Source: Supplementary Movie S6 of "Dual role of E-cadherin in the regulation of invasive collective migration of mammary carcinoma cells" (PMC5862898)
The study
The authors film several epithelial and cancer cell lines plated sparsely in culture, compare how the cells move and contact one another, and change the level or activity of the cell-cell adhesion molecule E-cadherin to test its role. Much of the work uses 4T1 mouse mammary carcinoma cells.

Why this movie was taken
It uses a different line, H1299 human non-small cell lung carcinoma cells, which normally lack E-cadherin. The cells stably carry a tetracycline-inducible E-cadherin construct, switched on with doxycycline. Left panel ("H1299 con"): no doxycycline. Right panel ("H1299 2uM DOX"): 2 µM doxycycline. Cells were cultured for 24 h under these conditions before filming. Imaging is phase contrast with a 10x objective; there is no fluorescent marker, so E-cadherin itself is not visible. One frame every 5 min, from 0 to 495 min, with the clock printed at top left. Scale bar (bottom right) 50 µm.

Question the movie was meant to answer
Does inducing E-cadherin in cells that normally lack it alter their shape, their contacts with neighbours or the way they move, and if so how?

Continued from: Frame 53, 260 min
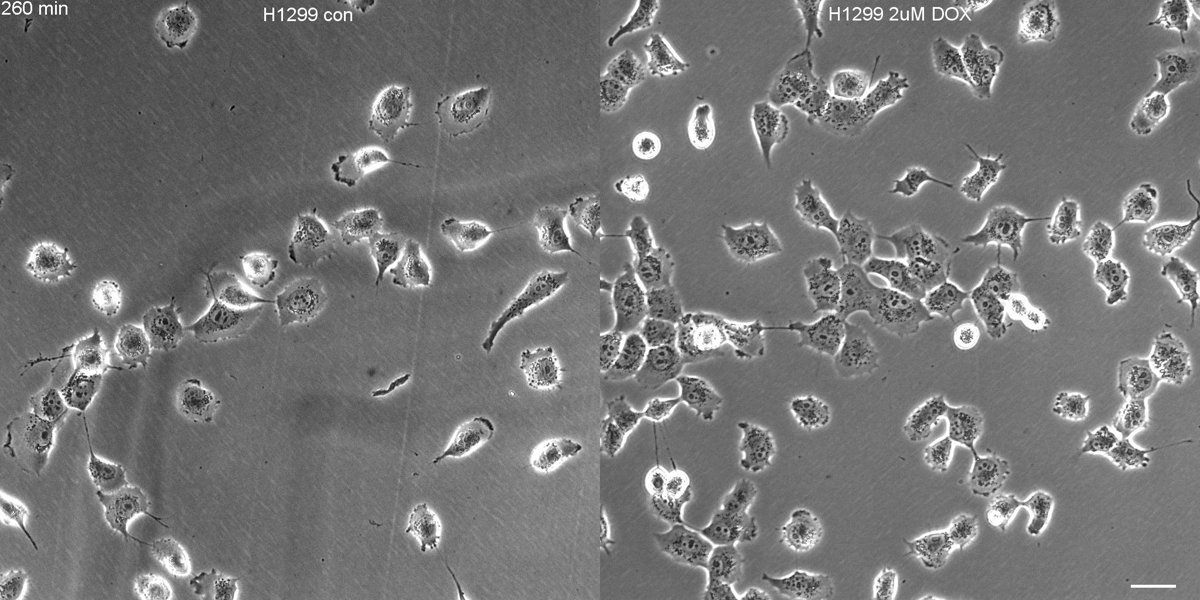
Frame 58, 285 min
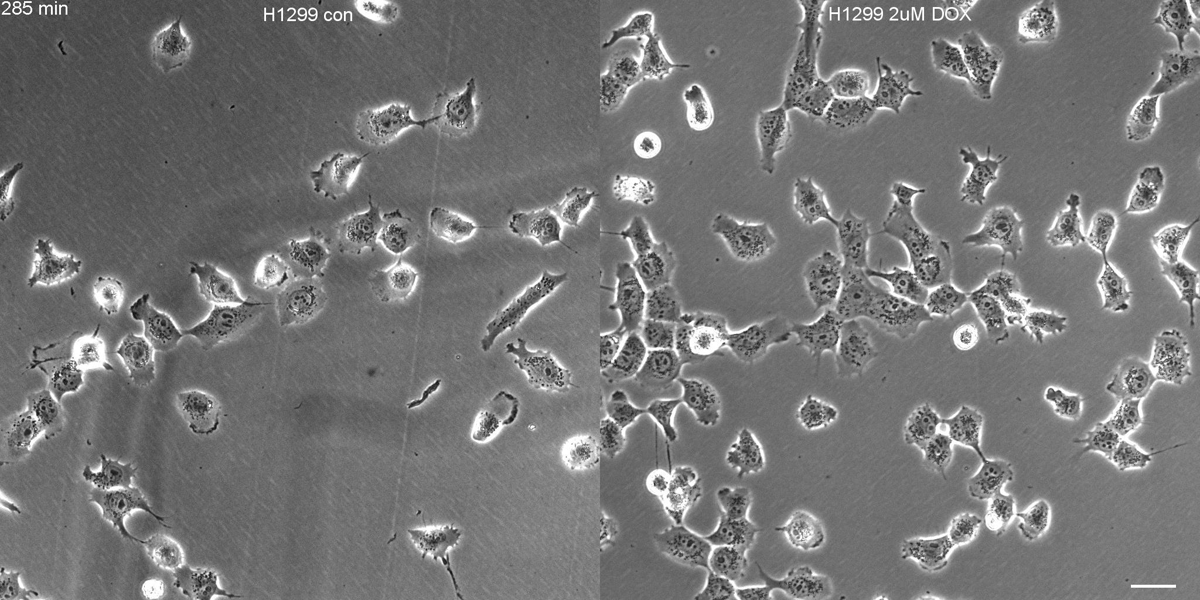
Control cells go on trading partners as their fronts change direction. The loose upper-middle cluster comes apart: its left cell ruffles away from 265 min and settles against a rounded neighbour and a spread cell by about 280 min, while its right-hand cell backs off until only a narrow neck remains. Two cells above connect through a thin process by 280 min. Lower right, a polarised cell pulls in its tail by about 280 min, loses its broad ruffle and rebuilds it by 285 min, so protrusion and rear release are only loosely coupled.

In the doxycycline-treated field, the small spiky cell extends down to the central island by about 275 min and an island cell stretches up to it, consistent with a new junction bearing tension. A lower-right chain also gains a pair. Yet the branched cell loses its neighbours, and the thread between the left and central islands becomes hard to trace. The right-hand daughters respread beside their old neighbours. The isolated blebbing mass broadens and flattens, which argues against death.

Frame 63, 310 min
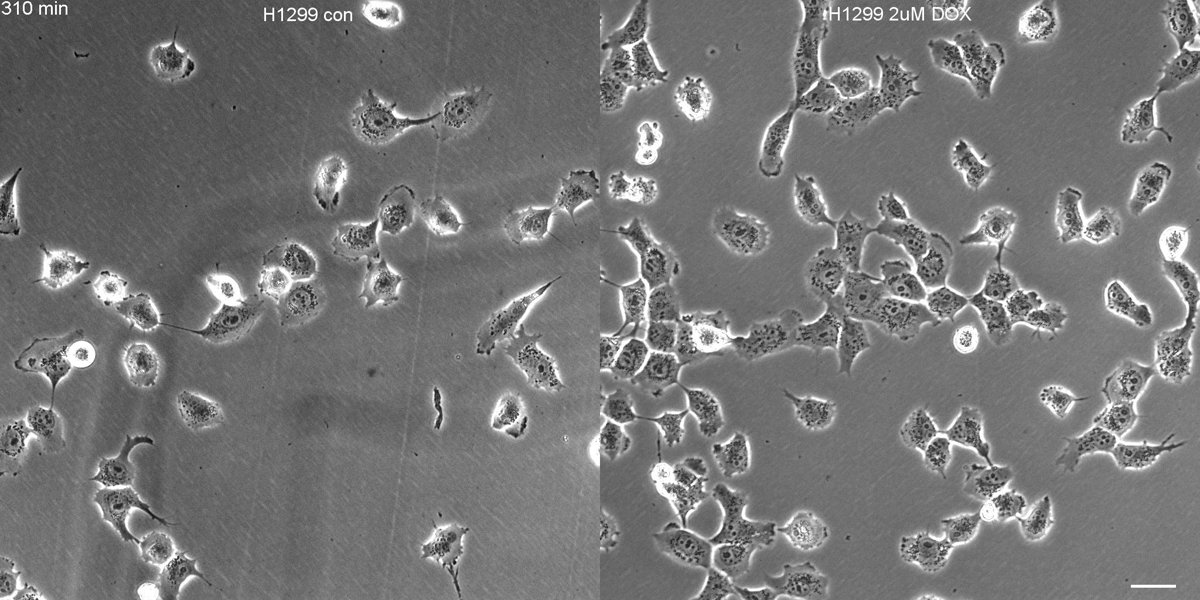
Control cells keep switching fronts, and this both strains old links and makes new ones. In the upper-middle trio, the lower cell leaves one partner by about 295 min and touches the other by 305-310 min. Beside the lower-left group, a cell advances to a rounded neighbour and draws its link to the cells behind into a long thread. The rod-shaped cell broadens its lower end and tapers its upper end, so one front now appears to be winning.

Doxycycline-treated islands grow more compact. The bridging cell spreads until it broadly contacts the central island by about 305 min, restoring a connection I had found hard to trace. The spiky cell shortens against that island as the stretched island cell retracts, consistent with junctions carrying contractile pull. The branched cell regains a thin link below, and far-right cells join the lower chain. Still, a right-hand trio's tether breaks by about 300 min.

An isolated rounded treated cell divides by 295 min; its daughters remain rounded and touching.

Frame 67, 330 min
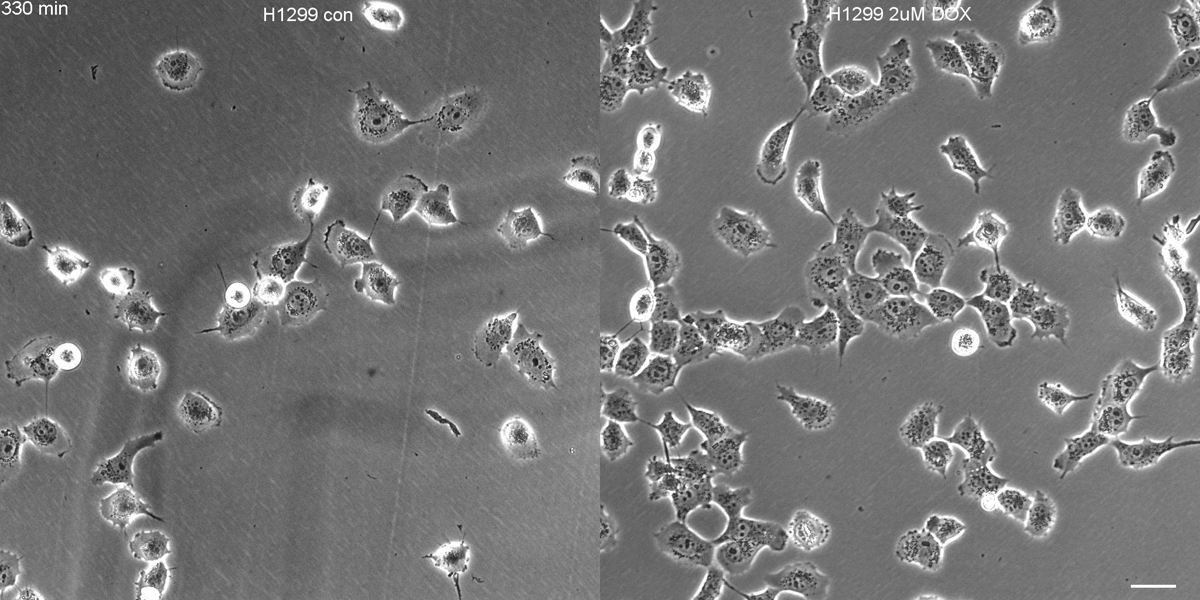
Control cells again gain and lose partners through the same forward crawling. In the upper-middle trio, the upper cell presses against its right-hand neighbour by about 320-325 min, while the left cell ruffles the opposite way and stretches their old contact into a thread. A single cell swings down and links by 320 min to a process from the cluster below, which then stretches toward it. The long thread across the left-hand gap fails by about 325 min. The rod-shaped cell withdraws its upper end while its lower edge ruffles, strengthening the case that one front has won. A rounded neighbour becomes fully spherical, probably entering mitosis.

Doxycycline-treated cells consolidate: a bright cell flattens into the bridge between the left and central islands, and a single cell spreads into the upper-left group by 330 min. The central island's gap reopens but its rim stays continuous, consistent with junctions bearing tension. Yet a pair leaves the lower-right chain by about 320 min. A rounded far-right cell appears to divide from 320 min while touching the chain.

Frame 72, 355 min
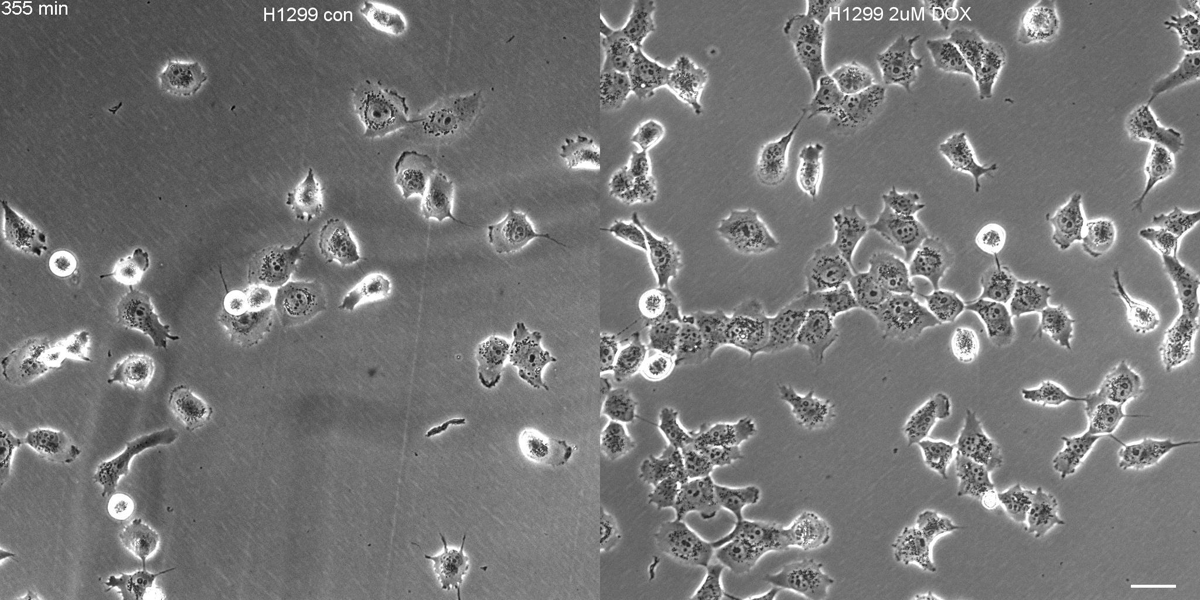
Control cells keep changing fronts faster than their contacts strengthen. The link from the upper single cell to the cluster fails by about 340 min, as does the thread between the two upper-middle pairs by 345 min. The lower cell then narrows and pulls away from its partner. A lower-right cell shows the crawling cycle clearly, spreading a ruffle from 335-340 min while its tail stretches, then retracting the tail by 355 min. The former rod-shaped cell is now compact against its neighbour and ruffles only along its lower edge, so that front has held; a different, lower-left cell draws out a long process. The spherical left-hand cell divides by 335 min, confirming mitosis, and two others round up.

Doxycycline-treated cells narrow the central island's gap as a rim cell spreads into it and others draw in, consistent with spreading plus contraction passed through junctions. The bright far-right cells flatten within their chain. Cells rounding in the left island and above the right-hand group keep contact, probably entering mitosis. Yet a cell leaves the upper arc by 350 min and another breaks its tail-like link to the central island by 355 min, so induced adhesion remains reversible.

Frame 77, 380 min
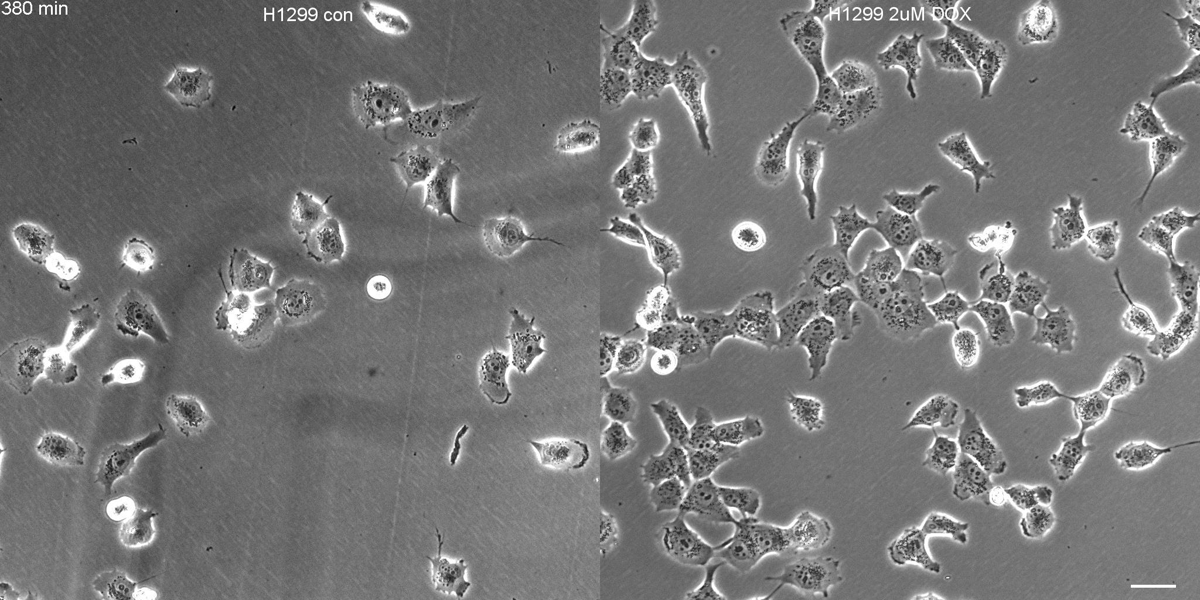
Control cells again convert forward crawling into short-lived contacts. An upper-middle cell swings its ruffling front toward its neighbour and meets it by about 365-370 min, while a lower-left cell parts from the one beside it by about 375 min. The daughters born on the left near 335 min flatten and crawl apart, stretching a neck that still holds, so post-mitotic cells soon resume opposing traction. The former rod-shaped cell keeps ruffling at its lower edge while its neighbour builds a front upward, so the two begin to pull apart. One rounded cell divides at 380 min, and a single cell becomes spherical by 370 min. Another, in the middle cluster, blebs strongly from 360 min, in either late division or death.

Both doxycycline-treated cells noted as rounding, at the left island and above the right-hand group, divide by about 370 min and stay beside neighbours, confirming mitosis without loss of attachment. An upper-left cell elongates strongly outward yet seems to keep its island contact, consistent with junctions resisting traction. Induced adhesion still yields, though: a lower-right cell loses its thread to the chain.

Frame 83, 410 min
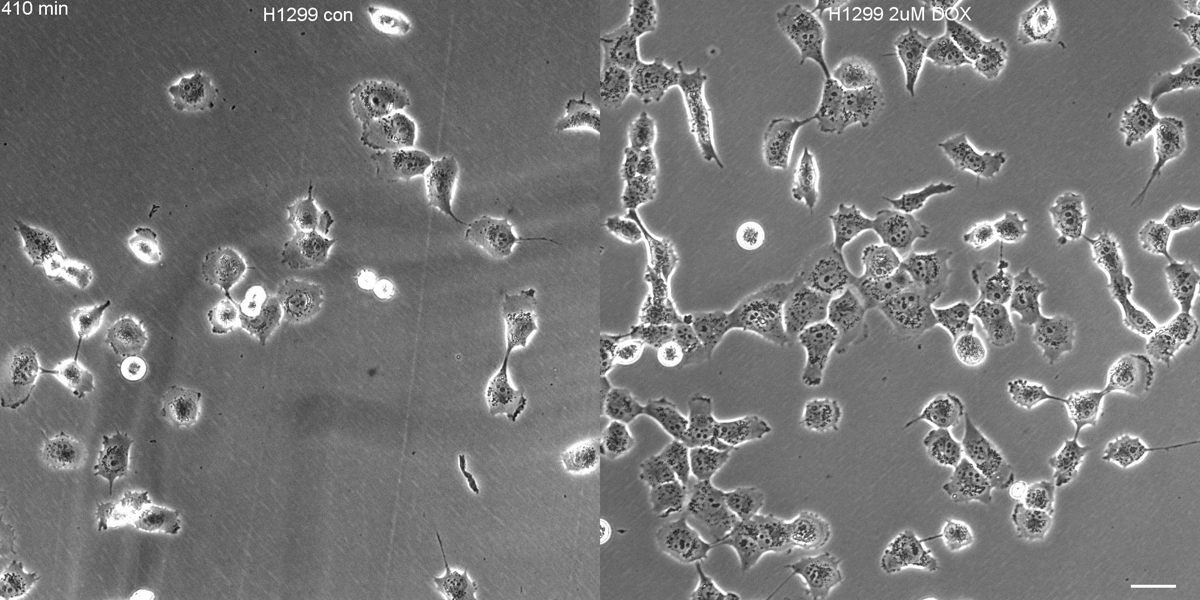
Control cells again let crawling fronts build and strain contacts at the same time. In the upper-middle field, one cell swings beneath its partner and meets the pair below by about 400-405 min, so four cells form a chain without induced E-cadherin. Two pairs, one on each side of the field, instead pull into thin necks as their members crawl apart, though neither breaks. A lower-left cell retracts its long upper process by 395 min, while its dividing neighbour's daughters respread in contact with the cell beside them. The isolated sphere divides by 410 min, and the blebbing middle-cluster cell becomes two-lobed, which favours division over death.

Doxycycline-treated groups link into longer chains. Left-hand daughters flatten within a column joining the upper-left group to the left island, and a right-hand cell bridges its pair to the far-right chain by about 400 min. An upper-arc link thins but holds, as E-cadherin junctions under traction might. The cell below the central island's right side, round since about 190 min, has broadened against its neighbours without dividing, far longer than the rounding of cells that did divide, so it may be arrested in mitosis or simply poorly spread.

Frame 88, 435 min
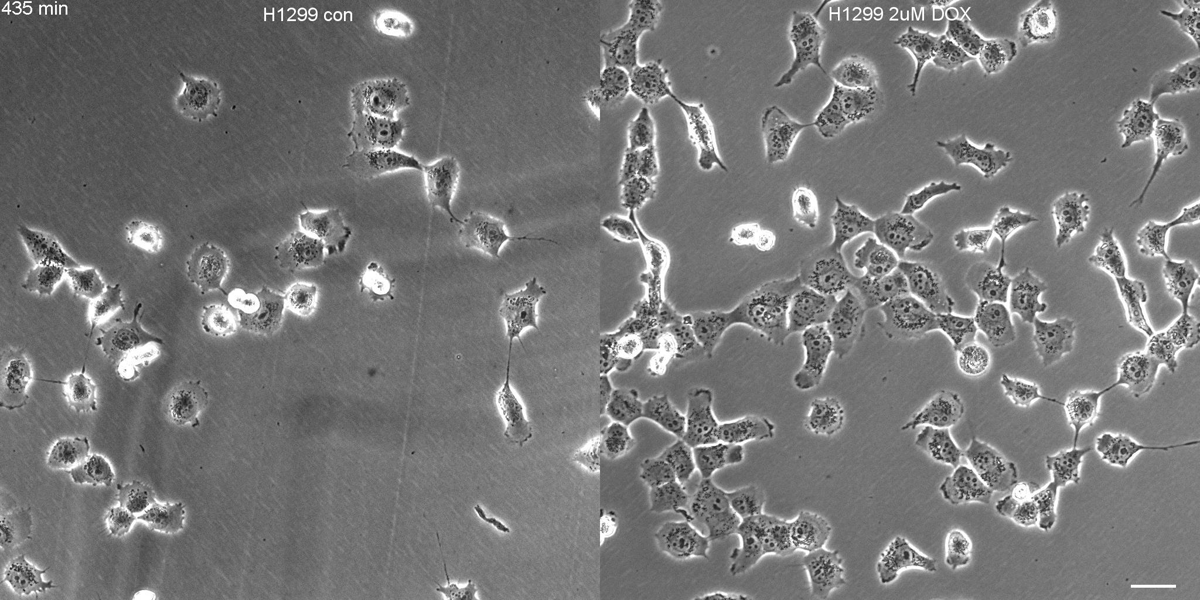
Control cells keep steering their fronts into new contacts while pulling on old ones. A lower-left cell withdraws its tail, swings its ruffling edge sideways and meets its neighbour by about 425-430 min. Recently bright upper-left cells flatten and reach the polarised cell below, extending a chain without induced E-cadherin. The right-hand pair's neck becomes a long thread but holds. A spherical cell divides by 420 min against a spread neighbour. The isolated daughters born near 410 min crowd into one irregular, blebbing body, either overlapping or failing cytokinesis.

In the doxycycline-treated field, the central island keeps its members and the elongated upper-left cell still hangs on by a stretched tether, consistent with junctions resisting traction. Yet the upper-arc link that held at 410 min breaks by about 430 min, and a bottom pair separates. Two spheres divide, one within the left island by about 430 min and one alone by 435 min. The round cell below the central island remains undivided but attached.

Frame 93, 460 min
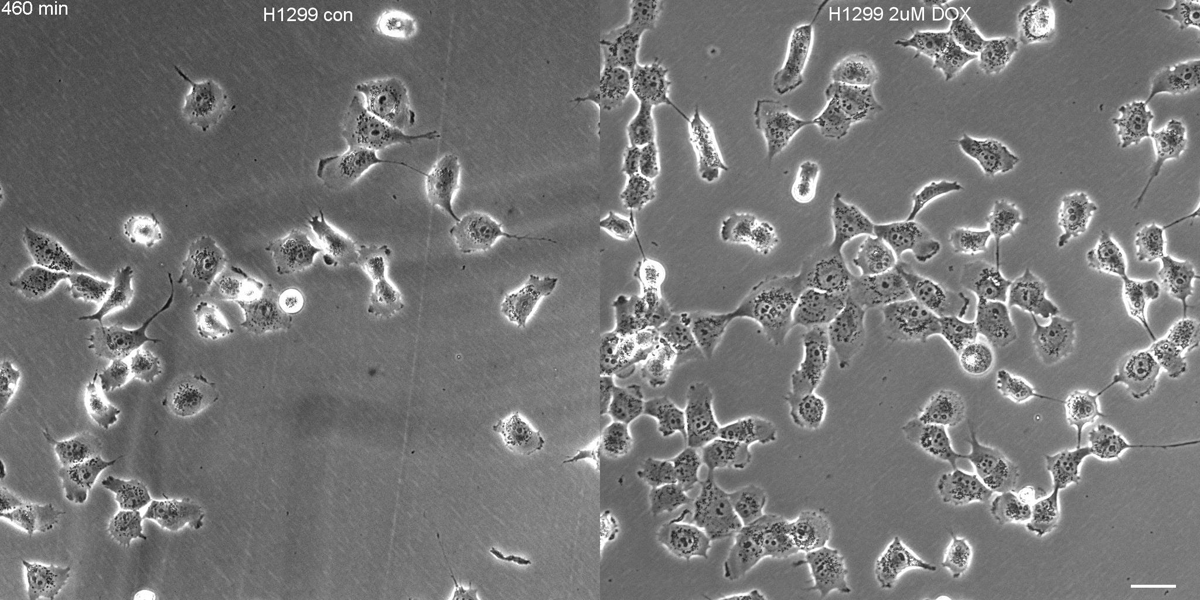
Control cells let forward traction both break old links and build new ones. The right-hand pair's thread fails by 445 min, and both cells recoil into compact bodies, suggesting the link carried tension. In the upper chain, one cell spreads a ruffling front outward from about 445 min, thinning its rear to a thread that holds. At lower left, a rounded cell loses its side thread by 440 min, crawls as a crescent and meets the flattening daughters beside it by 460 min. The isolated blebbing body elongates and spreads into two joined cells, one reaching the neighbouring pair, so failed cytokinesis now looks wrong.

Doxycycline-treated cells add contacts: a single cell joins the one hanging from the central island by about 450-455 min, and a right-hand cell presses against the chain. The upper-left tether still holds, consistent with E-cadherin resisting traction. The cell freed from the upper arc by 430 min shortens and crawls on, while the arc's remaining lower link survives. An isolated compact bright cell pushes a broad protrusion from one end by 455-460 min and narrows behind it, a change of front rather than a division.

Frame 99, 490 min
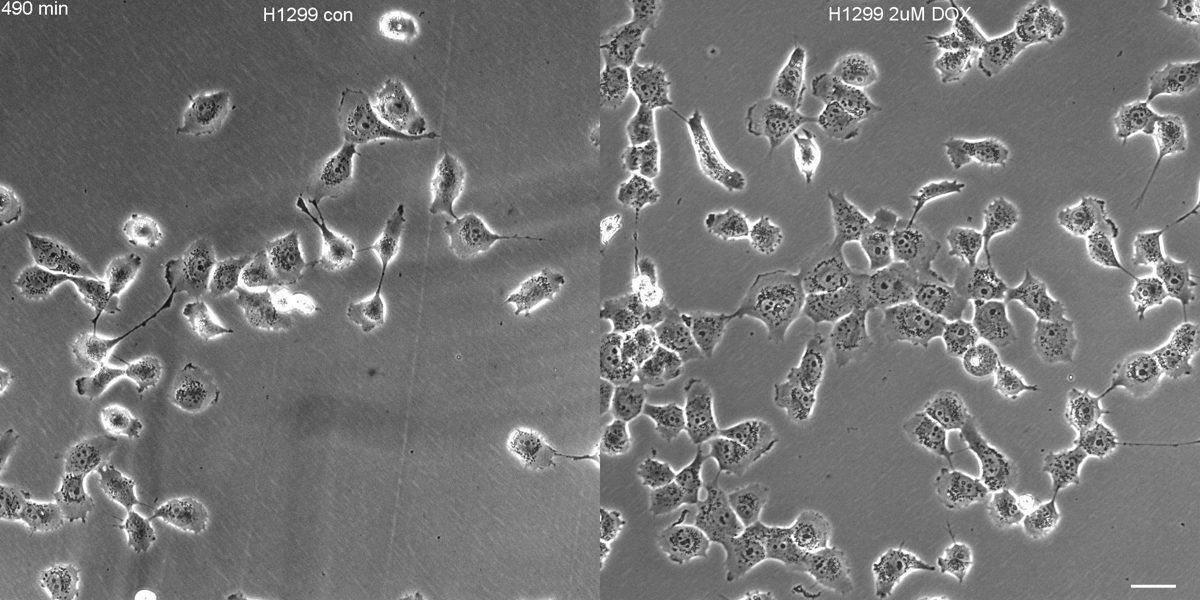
Control cells keep turning opposing traction into stretched links while other fronts find partners. The pair joined by a narrow neck in the middle field crawls apart from about 475 min, leaving a long thread that still holds at 490 min. Beside it, a cell settles into the middle cluster by about 480 min as its link to its old partner thins. The lower-left cell's long process reaches that cluster by 485-490 min, bridging two groups without induced E-cadherin, but the crescent cell rounds by 470 min, loses its new contact and respreads without dividing. A sphere divides by 475 min beside its neighbour.

Doxycycline-treated cells mostly gain contacts. Two single cells join the pair near the top, one of them the compact cell that had switched fronts and is now a spindle; bright left-island cells flatten in place, and the central island closes around a flattening cell, consistent with E-cadherin stabilising contacts. Adhesion remains reversible: a right-hand cell loses its tail link by about 470 min, then meets the island's rounded cell.

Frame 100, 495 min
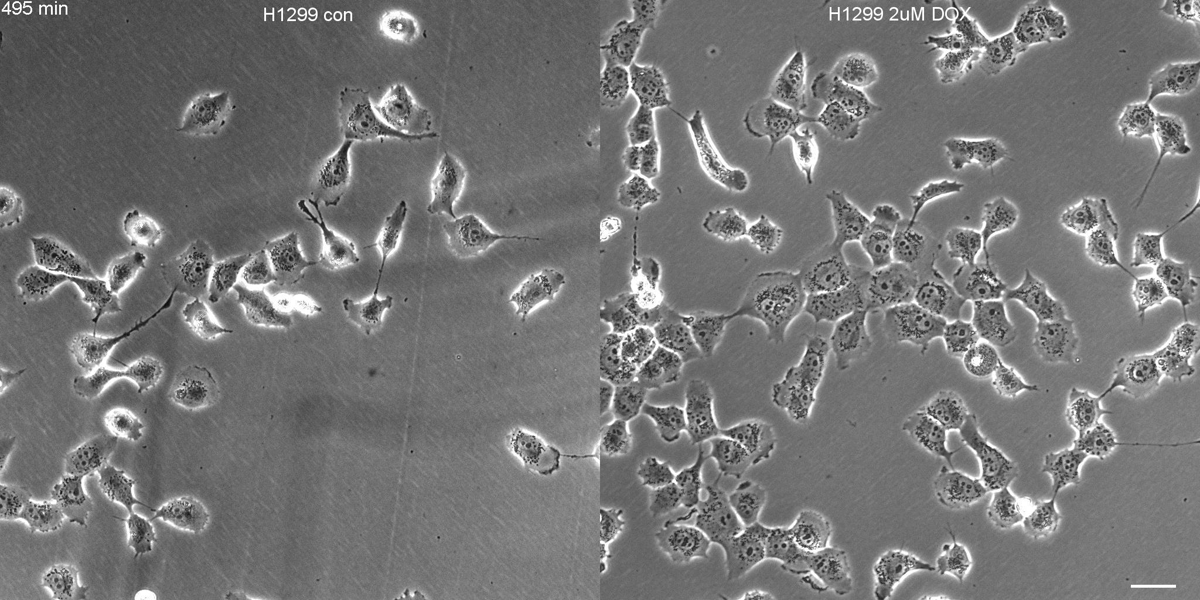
Control cells are still resolving opposing traction link by link as filming ends. The thin process joining the two-pronged cell to the elongated cell beside it gives way by 495 min, leaving a short stub. The elongated cell's long thread to its old partner holds while that partner ruffles at both outer corners, away from the link. In the middle cluster, the left cell's dark ruffle flattens into a thin edge as its neighbour raises a new one, showing how quickly actin assembly shifts.

Doxycycline-treated cells barely change: the central island keeps its members, the upper-left tether holds, and the round cell below the island stays attached and undivided.

Overall, treated cells kept moving, ruffling and dividing but tended to keep or regain neighbours, whereas control contacts more often became threads and failed. This fits E-cadherin prolonging contacts without stopping motility, though the treated field began more crowded and E-cadherin itself was not imaged.

